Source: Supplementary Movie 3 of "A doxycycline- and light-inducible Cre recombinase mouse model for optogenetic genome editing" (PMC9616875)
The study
The authors build versions of a Cre recombinase (DiLiCre) that is expressed only with doxycycline and designed to be held in the cytoplasm until 405 nm violet light cuts it free. They test it in cultured cells, organoids and mice.

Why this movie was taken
It is the no-light control for DiLiCre1.0. HEK293T cells stably carrying DiLiCre1.0 and a Cre reporter were given doxycycline but not violet light. DiLiCre1.0 itself fluoresces green. The reporter gives membrane mTurquoise2 (mTq2, cyan) before recombination and nuclear RFP (nRFP, red) after it. Confocal time-lapse; six panels of the same field, left to right: bright field, DiLiCre1.0, mTq2, nRFP, merge of mTq2 and nRFP, merge of these with bright field. The printed clock (read as hours:minutes) runs from 00:00 to 60:50, about 10 min per frame. Scale bar 100 µm. The image panels are blank in the last frame.

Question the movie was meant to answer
In doxycycline-treated cells kept from violet light, does the reporter change colour or not, and if so in how many cells and when?

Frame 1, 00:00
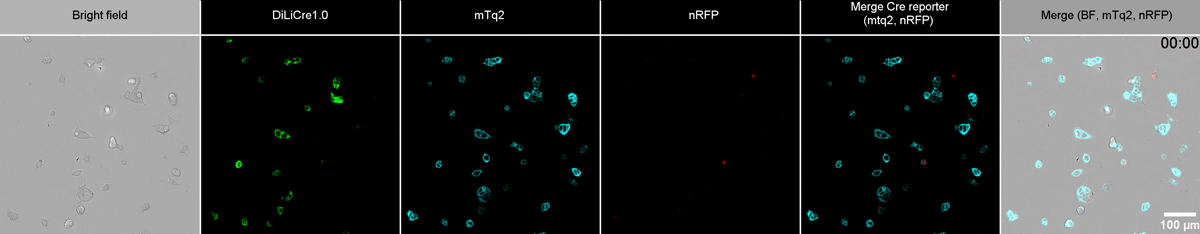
These HEK293T cells carry a two-part genetic switch. Doxycycline turns on DiLiCre1.0, a green-fluorescent Cre that should stay in the cytoplasm until 405 nm light cleaves it free. Freed Cre can enter the nucleus and recombine the reporter's lox sites, which ends mTq2 production and starts nRFP. That change is permanent and inherited by daughters, so even a brief leak of Cre would leave a lasting record, although nRFP needs hours to be made and mature, and existing mTq2 must be diluted or degraded. With violet light withheld, the movie tests how well Cre is confined.

At the start the population is sparse and almost entirely unrecombined: mTq2 outlines nearly every cell and the borders between touching cells in small clusters. DiLiCre1.0 is already present, but strong in only some cells, so induction is uneven and the weakly expressing cells test confinement less stringently. Just a couple of distinct nRFP signals appear. One fills a small, round cell with a faint mTq2 rim, which could be a cell that recombined before filming or a dying, autofluorescent one; a single frame cannot separate these. Later nRFP in healthy, dividing nuclei would indicate leak, possibly helped by the light used for imaging.

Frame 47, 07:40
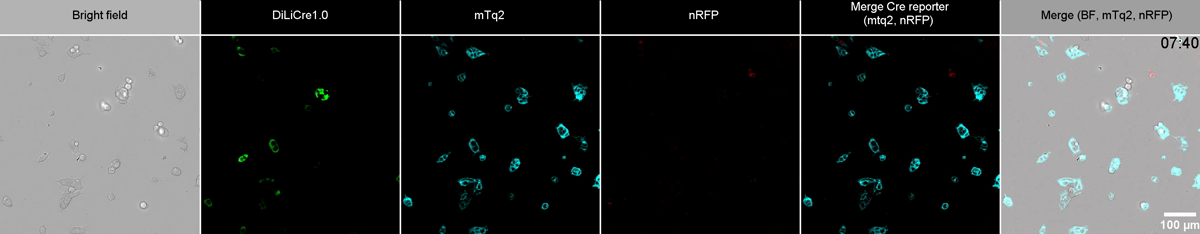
Most cells keep an unrecombined reporter through the first seven and a half hours, but weak nRFP now travels with a few cells near the upper-left corner. The cells remain motile and adhesive: the large cluster draws in from an elongated patch into a compact group, and a small cluster below it becomes a fuller rosette of cells, probably through both regrouping and division.

The round nRFP-positive cell fluctuates but does not fade away. It is still bright at 06:10 beside the rosette, and at 06:20 its nRFP and mTq2 rim are both gone while a refractile sphere stands in its place. It has probably lifted out of the focal plane or been carried off, as a weakly attached, perhaps dying cell would. The other early signal stays irregular, without an mTq2 outline, and is more likely debris.

In the upper-left, an mTq2-lined, DiLiCre1.0-rich cell carries a small nRFP spot from about 04:00, and a second nRFP-bearing cell enters from the edge near 06:00. Since nRFP lags Cre release by hours, a leak here would have happened around or before the start of filming.

DiLiCre1.0 signal falls by about two-fifths across the field. Bleaching, dilution or focus could explain this, as could slight photocleavage by the imaging light if cleavage destroys the green fluorophore.

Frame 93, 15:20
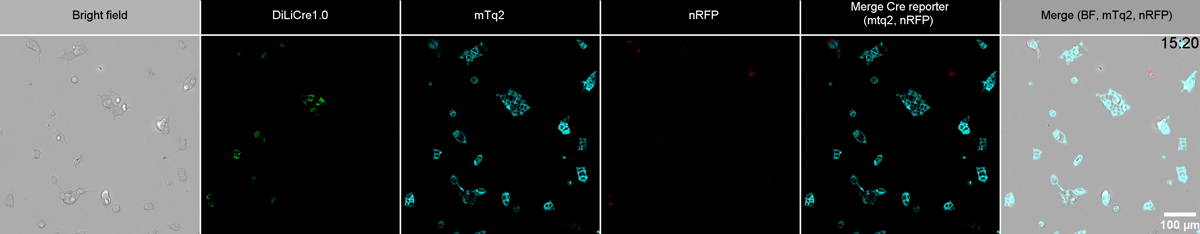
The cells are proliferating with the reporter largely unswitched. The large cluster picks up a small neighbouring cell by about 11:30, when cells along its edge are rounded as they would be for mitosis. It then spreads into a flat sheet with many more mTq2-lined compartments, so it grows by recruitment and probably by division. To its right, an enlarged cell rounds up by 14:00 and by 15:20 is a tight group of about three or four compartments. This fits mitosis, perhaps multipolar, though an adjoining cell may contribute.

Two small groups now look like candidate recombinants. In the upper-left, nRFP more than doubles between about 08:00 and 14:00 and resolves into two spots that move with the mTq2-lined cells. In a lower-left cell near the edge, a nucleus-sized nRFP spot appears by about 10:20, lying in the DiLiCre1.0-poor centre of a DiLiCre1.0-ringed cell; by 15:20 there are two. That layout is what a recombined nucleus inside Cre-rich cytoplasm would give, and argues against spillover from DiLiCre1.0. The irregular nRFP signal stays put while cells move around it, strengthening the debris reading.

DiLiCre1.0 in the cluster becomes dimmer and patchier as cell number rises and the cells flatten, which fits dilution and thinning, with bleaching still possible.

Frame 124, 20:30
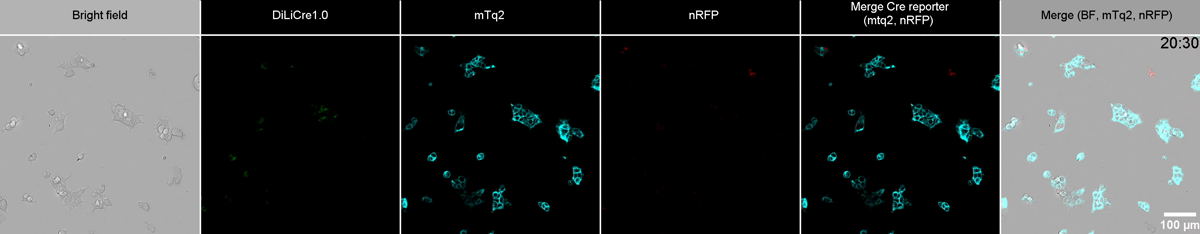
The cells go on adhering, migrating and dividing, and most of the population still shows no recombination. A single rounded cell just below the upper cluster becomes a small multi-compartment group by about 18:00, consistent with division. The bright group beside the large cluster fills out by 16:10, probably absorbing its dim neighbour, and a small group reaches it by 20:30. In the lower field, cells spread into a loose group with fainter mTq2 but no nRFP gain, which favours membrane thinning over recombination.

nRFP persists in the upper-left cells without further gain as they round up near 19:30, while the lower-left candidate slips out of the field by about 20:00. Faint nRFP becomes visible as two spots inside the mTq2 outline of a spindle-shaped cell or pair at mid-left from about 16:00, just as DiLiCre1.0 there falls, so it cannot simply be DiLiCre1.0 spillover. It is still weak enough for autofluorescence. Another weak signal follows a cell beside the upper cluster before fading by 19:40. Residual mTq2 would be expected soon after recombination, so it does not rule these cells out.

DiLiCre1.0 dims across most cells, too fast for division alone to explain in the large cluster, whose cell number changes little. Bleaching, focus or light-driven loss probably contributes.

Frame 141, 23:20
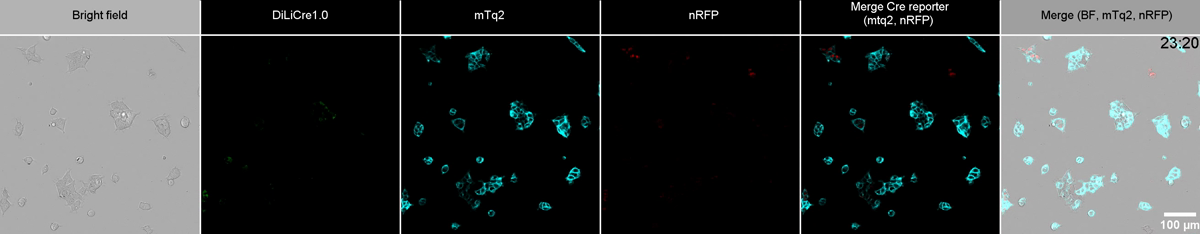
The upper-left candidate cells gain nRFP sharply, making a leak there more credible. The nRFP already carried by this rounded cell or pair roughly triples between 20:00 and 24:00 as it spreads into a flatter group, with two or three separate spots by 22:00 that stay with the cells through 23:20. DiLiCre1.0 has meanwhile faded almost to nothing in them, so the signal is not spillover. Dim mTq2 still outlines the cells, as expected if Cre has removed the mTq2 gene but old membrane protein is still being diluted. The group is probably a small clone from an early leak, although its spreading into focus could exaggerate the increase. The mid-left spindle also keeps two weak nRFP spots. A faint nRFP speck beside the upper cluster at 23:20 is too brief to judge.

Elsewhere, the cells keep mTq2 and rearrange. The large cluster rounds up, then opens a notch on one side as its cells shift or leave focus. The small group beside its bright neighbour detaches by 22:00, so that contact was transient. DiLiCre1.0 remains faint.

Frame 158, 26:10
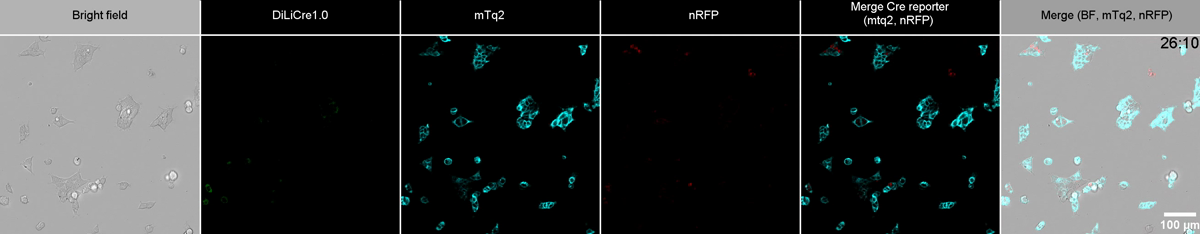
Recombination candidates now occupy a few small groups, and none is visibly expanding. nRFP persists in the upper-left as two to four spots that move with the cells, dims somewhat near 25:40 and returns by 26:10. Its persistence in cells still outlined by dim mTq2 supports a small leak-derived clone, but there are no clear new daughters. The mid-left spindle keeps weak internal nRFP although its DiLiCre1.0 has vanished, and weak nRFP comes back at the left edge with DiLiCre1.0-bearing cells. A brighter nRFP spot appears among the lower cells at 26:00, where round, refractile cells sit. Because nRFP should accumulate over hours, its sudden arrival could mean a nucleus moving into focus or autofluorescence from a dying cell, so it needs to persist before counting as recombination.

The lower group loosens: a column of about three cells separates by 24:20, while several neighbours become round and refractile. Rounding fits mitosis, but cells that stay rounded and weakly attached could be dying. The large cluster's notch closes and reopens, and its bright neighbour compacts, then stretches, reflecting changing adhesion. These cells keep mTq2, and DiLiCre1.0 is near its lowest level over the field.

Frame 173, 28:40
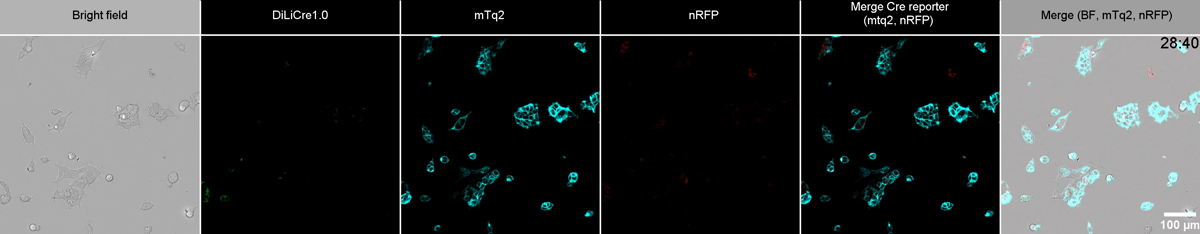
The lower cells are re-forming contacts: the separated column is drawn back in by about 27:20, and by 28:40 its cells share mTq2-lined borders in a more compact group. Most of the round, refractile cells there have flattened, which favours mitosis or temporary detachment over the death I raised earlier. At the lower right, a group that was a column of about three compartments until 24:20 had balled up into refractile lobes, leaving only a small mTq2 ring in focus near 26:40; by 28:40 it shows as a compact, multi-part rosette. This is mainly contraction and a return to focus of existing cells, with division possible but not required, and all the compartments keep mTq2.

Recombination has not clearly spread. nRFP stays with the upper-left cells but weakens overall. The lower spot fades around 27:00 to 27:50 and is back by 28:20, so it suggests a nucleus or attached debris crossing the focal plane, not fresh reporter synthesis. The two faint nRFP spots in the mid-left spindle have now persisted for about twelve hours, the last several without detectable DiLiCre1.0, so this is a candidate recombined cell or pair, though very dim.

The large cluster closes its notch, elongates, then rounds up, probably through shifting cell tension and adhesion. DiLiCre1.0 remains faint.

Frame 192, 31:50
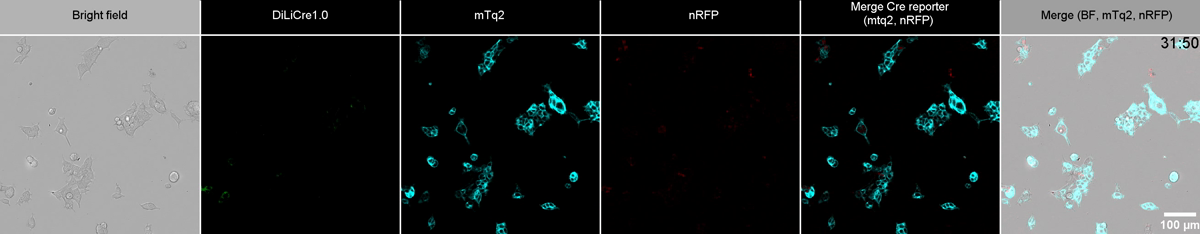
The cells are shifting from compact to spread, and most still keep mTq2. The large cluster stays round until about 29:40, then flattens and spreads into two lobes by 31:50, as expected if cell–substrate traction begins to outweigh cell–cell tension. A rounded cell within it at 30:20 gives way to adjoining compartments by 30:50, possibly a division. Its bright neighbour stretches into a spindle, and a thin process near its tail reaches the group at the field edge by 31:50, probably a protrusion or a retraction fibre. The mid-left spindle cell rounds at 29:10 and re-spreads without obvious daughters, so brief detachment is as likely as mitosis.

nRFP in the lower group peaks near 29:40, then weakens but remains with the group through 31:50. This makes a small recombined patch more plausible than I suggested, though without steady accumulation it is unproven. The upper-left nRFP persists without clear expansion. Very faint nRFP along the large cluster is near background. Any leak therefore remains rare.

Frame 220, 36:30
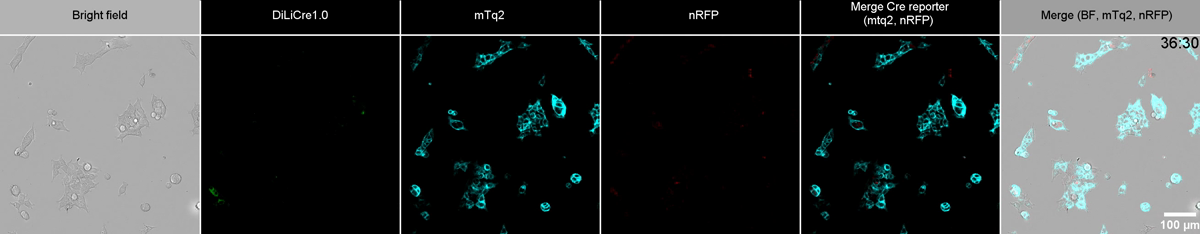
The cells keep spreading and exchanging neighbours, while the reporter stays largely unswitched. The bright group stretches between a dim mTq2-lined cell at each end, then rounds up: the one at its tail is drawn in by about 35:40, while the other pulls out and by 36:30 stands alone. The tail feature I called a protrusion or retraction fibre was therefore probably a thinly spread cell, whose link with the edge group was lost by 32:40. The large cluster contracts from two lobes, then spreads pointed edges, consistent with traction on the substrate.

A weak nRFP patch at the end of the upper cluster moves with the cells throughout, so it is cell-associated and a candidate recombined nucleus, but it does not strengthen. The irregular nRFP signal nearby stays fixed, as debris would. Upper-left and lower-group nRFP remains weak, without clear clonal expansion. The lower-left cells recover DiLiCre1.0, which rises by more than half from 32:00 to 36:00, and their weak nRFP also rises by about half. They still carry bright mTq2, so any escape of Cre there is partial or recent.

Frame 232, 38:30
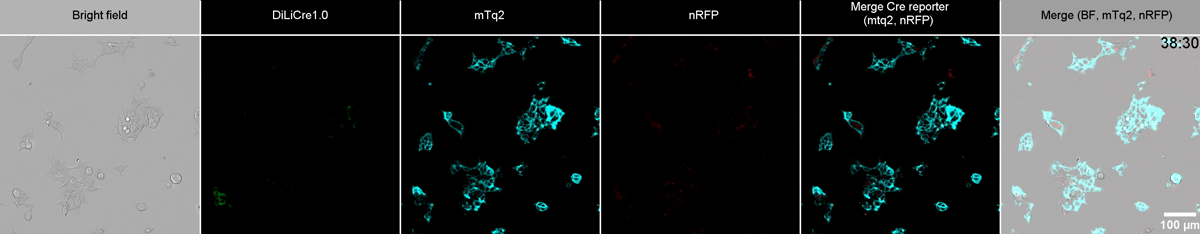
The bright group rejoins the large cluster, showing that these cells can still form contacts after moving apart. The two touch at one corner by 37:10, the slit between them narrows through 37:50, and by 38:30 the bright cells spread into a shared border. Their mTq2 stays much brighter than their neighbours', so expression probably differs between lineages. These bright cells show no clear nRFP, consistent with confinement. The lower group spreads into a more continuous sheet that keeps mTq2.

Beside the mid-left group, a spot present at 37:50 in both the DiLiCre1.0 and nRFP channels favours autofluorescence, probably from a refractile rounded cell or debris there. The nRFP inside the nearby mTq2-lined spindle is different: it has stayed with the cells as two spots, has no detectable DiLiCre1.0 over it, and has slowly more than doubled since about 22:00. That makes it a genuine, though very dim, recombination candidate. The upper-left and lower-group signals remain weak, so leak still looks rare.

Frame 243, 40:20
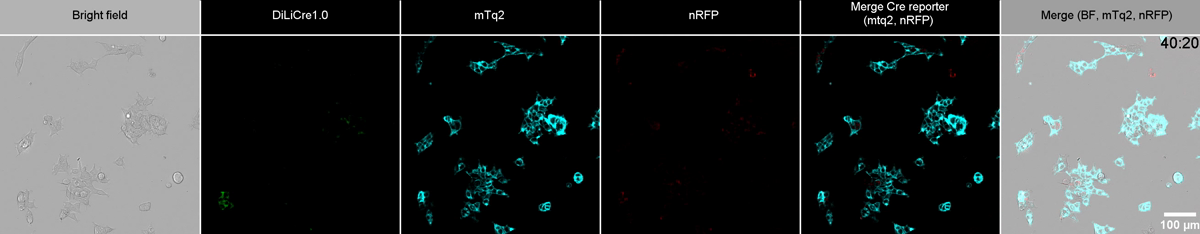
The large cluster is gaining one cell while loosening its hold on another group, so adhesion stays in flux but Cre activity does not visibly rise. A lone mTq2-lined cell above the cluster sends a thin process toward it by 38:50, makes contact around 39:10 to 39:20, and is drawn into its edge by 40:00, as expected if new cell–cell adhesion lets contraction pull it in. The bright cells keep their broad border until about 39:40, then round up and part along much of it by 40:00, leaving a narrow contact, probably because their cortical tension exceeds adhesion to the dimmer neighbours.

Two rounded, refractile cells at the lower group flatten by 39:40, consistent with re-spreading after mitosis or detachment, and the group extends more pointed edges.

The upper cluster's nRFP patch stays with its cells as they stretch into a chain, but does not accumulate. The fixed, irregular signal brightens briefly at 40:00, then reverts, unlike reporter synthesis. DiLiCre1.0 remains strongest in the lower-left cells, which keep bright mTq2.

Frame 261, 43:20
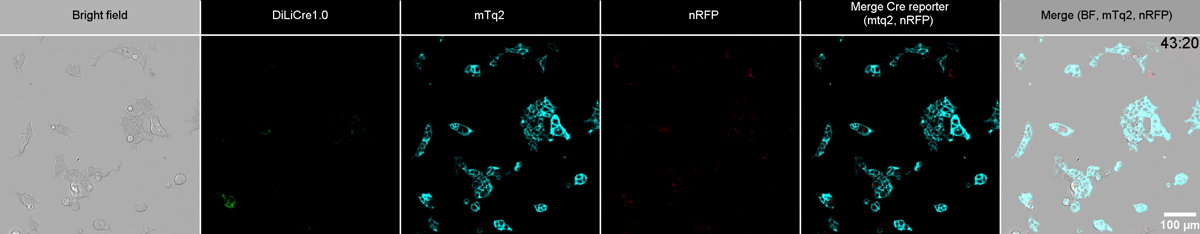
The cells are still dividing and remodelling contacts without widespread switching of the reporter. The lone cell between the large cluster and the lower group withdraws its corners, is round by 41:50 and elongates into an apparent pair by 43:20. Rounding for about an hour followed by two compartments fits mitosis, and both keep mTq2.

The lower group loosens, links to a neighbour through a thin process by 41:50, then shortens that bridge and compacts by 43:20, as expected if new adhesion transmits contractile tension. The upper chain instead separates around 41:50, leaving a small group behind. The bright cells flatten into a wedge joined to the large cluster mainly at one end, around an open gap, so adhesion there remains partial.

The mid-left cells begin to regain DiLiCre1.0 around 42:00 after many hours without it, probably through renewed expression. Their nRFP was present throughout that gap, so it does not depend on DiLiCre1.0 light spilling over; a recombined, dim-expressing cell fits, and stable autofluorescence remains possible. DiLiCre1.0 has also been climbing in the lower-left cells. Small, dim nRFP points are now more numerous in the large cluster, each far weaker than the lower-left spots, so they are not yet convincing nuclei.

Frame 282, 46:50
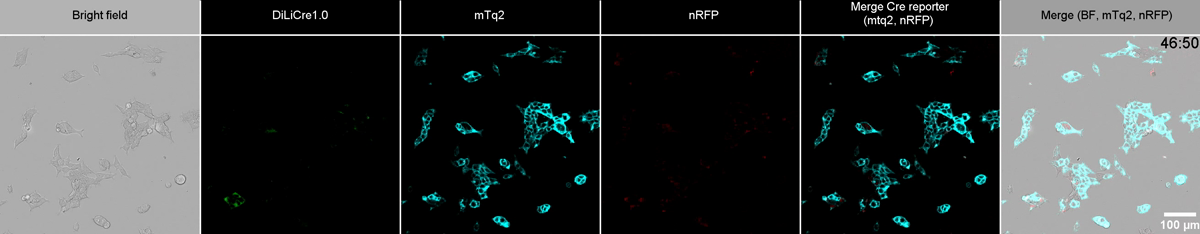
The large cluster is being pulled open as its cells rejoin the bright group. The bright cells largely draw away by 44:00, re-establish contact from 45:00, and by 46:50 hold a firm junction. Cells of the large cluster stretch toward it in two strands around a widening gap, as expected if new adhesions carry contractile tension through the sheet, though cells leaving focus could exaggerate the hole. In the upper chain, the separated cells relink by a thin process at 44:00 to 44:30. The link is gone by 45:00, leaving one small cell that first rounds, then elongates, so that adhesion was too weak to last. The lower group loosens into smaller units.

Nearly all these cells keep mTq2. The lower-left cells, the strongest DiLiCre1.0 expressors and so those where leak would be likeliest, are now the clearest candidates: their nRFP rises by nearly two-thirds between 42:00 and 44:00 and holds, as discrete spots lying mostly where DiLiCre1.0 is weak. That placement favours recombined nuclei over spillover. The group's mTq2 persists, as it would while old membrane protein is being diluted. The other nRFP candidates do not expand, and visible leak stays rare.

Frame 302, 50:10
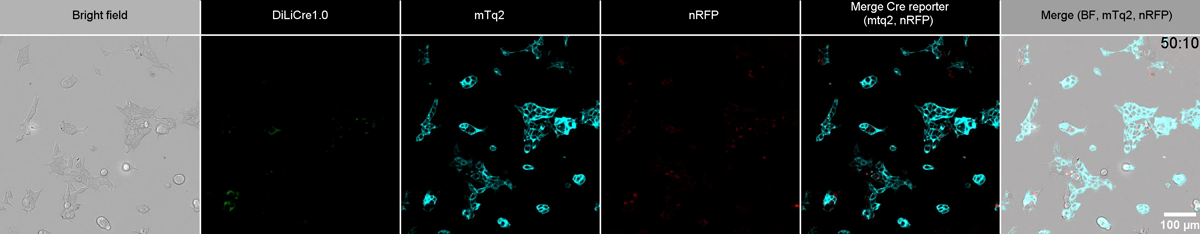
The large cluster is sealing its internal gap while losing its hold on the bright group. Its cells fill the opening between 48:00 and 49:00, probably by spreading and sliding into it, though some could be returning to focus. The strand to the bright group shortens, and by 49:40 to 50:10 those cells have rounded into a compact mass almost free of the cluster, so the junction I called firm was only temporary. In the lower group, nearby small clusters merge by 48:30, then the sheet thins and its edges stretch. Two small neighbouring cells link by a thin process around 49:00 to 49:40, then part and round up.

Weak nRFP stays within the mTq2-lined mid-left cells, and the lower-left spots hold their recent gain, so both remain recombination candidates. The apparent burst of faint nRFP points in the lower group and large cluster at 50:10 is mostly a momentary rise in image background, and some of the lower-group points coincide with mTq2-channel specks, which suggests debris. At 50:00 to 50:10 strong nRFP appears in a rounded, mTq2-lined cell group coming into the field at the right edge, probably carried in rather than newly made. Most cells retain mTq2, so any leak remains limited.

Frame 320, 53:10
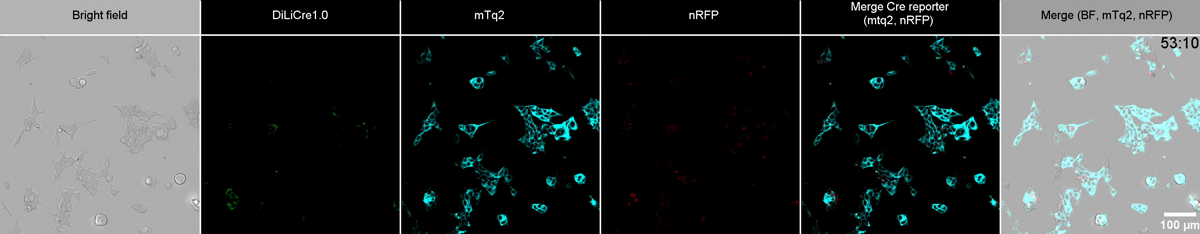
The large cluster's seal does not hold: the cells are again being drawn apart as the bright group regains contact. A gap opens inside the cluster by 51:40 and by 53:10 opens outward, leaving an upper arm largely separate while the lower cells meet the bright group, which spreads sharp corners. Traction across unevenly adhesive contacts probably drives this, although some cells may leave focus. A rounded cell at the cluster's lower tip is reabsorbed and flattens.

Below it, a lone cell becomes about three compartments between 50:40 and 51:40, stretches into a short chain, then compacts by 53:10. Division is likely, but overlapping cells could contribute. The small pair left of the cluster extends a long, thin process toward it without making contact.

These cells retain mTq2. The strong nRFP at the right edge drops out by about 51:20 as its rounded, refractile group shifts at the field border, too fast for reporter turnover, so the cell has moved out of view or focus. The lower-left spots persist in the DiLiCre1.0-rich cells and stay at about twice their level of 40:00, which supports a small leak-derived group there. Elsewhere leak still appears limited.

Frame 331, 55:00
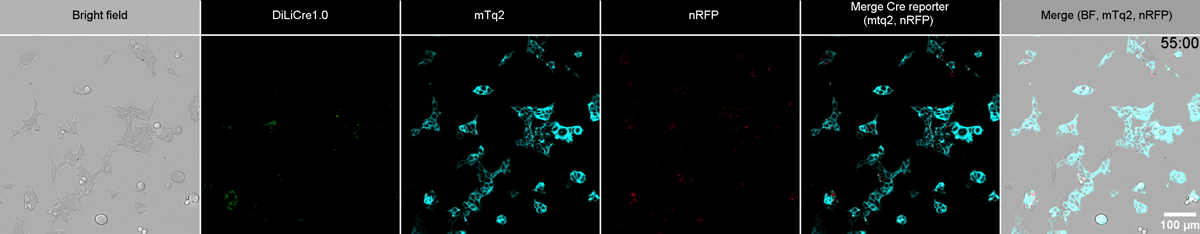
The large cluster is redistributing its tension rather than breaking apart. Its upper arm shortens and draws back toward the main body by about 53:50, partly undoing the separation I described. From 54:20 a gap opens lower down, between the left column and the cells facing the bright group. That contact stays narrow, so traction from it may be pulling on weak junctions inside the sheet, though focus could contribute. The small group to the left retracts its long process between 53:30 and 54:00 and becomes compact, as expected for a protrusion that found no partner. The lower group loses a cell held by a thin thread, then joins the lower-left cells in a continuous band by 55:00.

Most of these cells keep mTq2. The small left group retains stable, weak internal nRFP while regaining DiLiCre1.0. The lower-left spots brighten and enlarge, with nRFP up by about a third on 52:00, a slow gain at a pace reporter accumulation could explain. A new nRFP point near the bright group persists from 54:20, still too small and recent to call a recombined nucleus, and nRFP is visible again in the group at the lower-right edge by 55:00. Visible leak remains rare.

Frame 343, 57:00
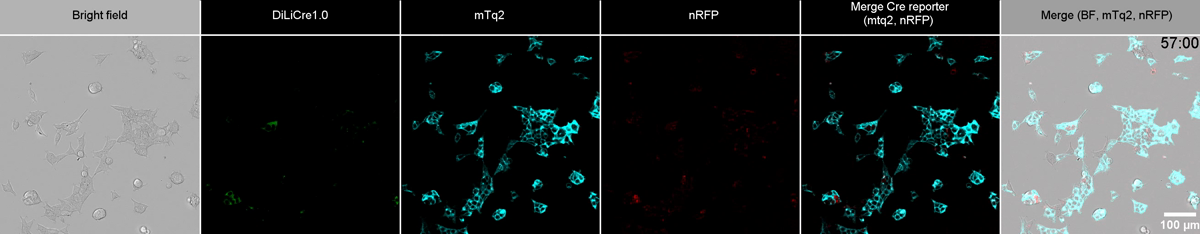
The large cluster re-establishes cohesion while its edge cells reach out to a new neighbour. Its internal gap narrows by 55:40 as the cells facing the bright group spread, and that contact becomes broad again. The upper arm thins at its base around 56:00 to 56:20, then reconnects more fully by 57:00. At the lower-left corner, cells stretch toward an arm of the lower group until the tips nearly or just meet at 56:20. By 57:00 that arm hangs from the lower group by only a faint thread, so tension along the chain probably outweighs its older junction. The small group above the cluster rounds up, presumably by contracting.

Weak nRFP spots persist inside mTq2-lined cells beside the bright group and are slightly clearer by 56:40, making them plausible late recombination, though focus could explain the gain. In the lower-right edge group, nRFP peaks near 55:40 beside refractile cells, weakens around 56:10 and partly returns, so it persists and the dips probably reflect rounding and focus. The lower-left nRFP keeps rising, reaching about three times its level of 40:00. mTq2 otherwise persists, so visible leak stays limited.

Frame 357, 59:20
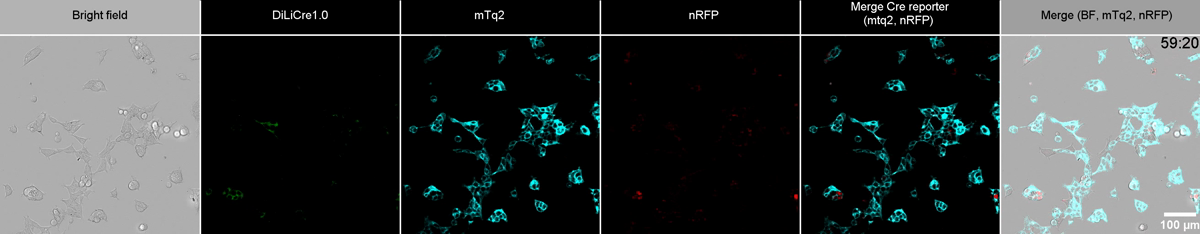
The bright group is breaking up under its own contraction. Its cells pull in by 57:20 and round by 57:50. One part stays with the large cluster while another pulls away, briefly touches again around 58:10 to 58:30, then stands alone by 59:20. Several cells there become round and refractile, so mitotic rounding, detachment or early death could underlie the loss of adhesion. A hole opens inside the large cluster from about 58:10 and widens by 59:00, probably because traction from its stretched corners strains weak junctions.

The strongest nRFP is now in the mTq2-lined group at the lower-right edge, where it brightens from 58:00 and saturates by 58:50. It is compact and nucleus-sized, with no matching DiLiCre1.0 or mTq2 signal over it, so it looks like a recombined nucleus returning to focus, although the refractile cells around it leave a dying cell possible. The lower-left signal is at its highest near 58:00, and mTq2 beside those spots has become weak while the rest of the same group stays bright. Falling mTq2 with rising nRFP is the pattern expected of recombination. nRFP inside the large cluster stays with its cells but is dim. Most cells keep mTq2.

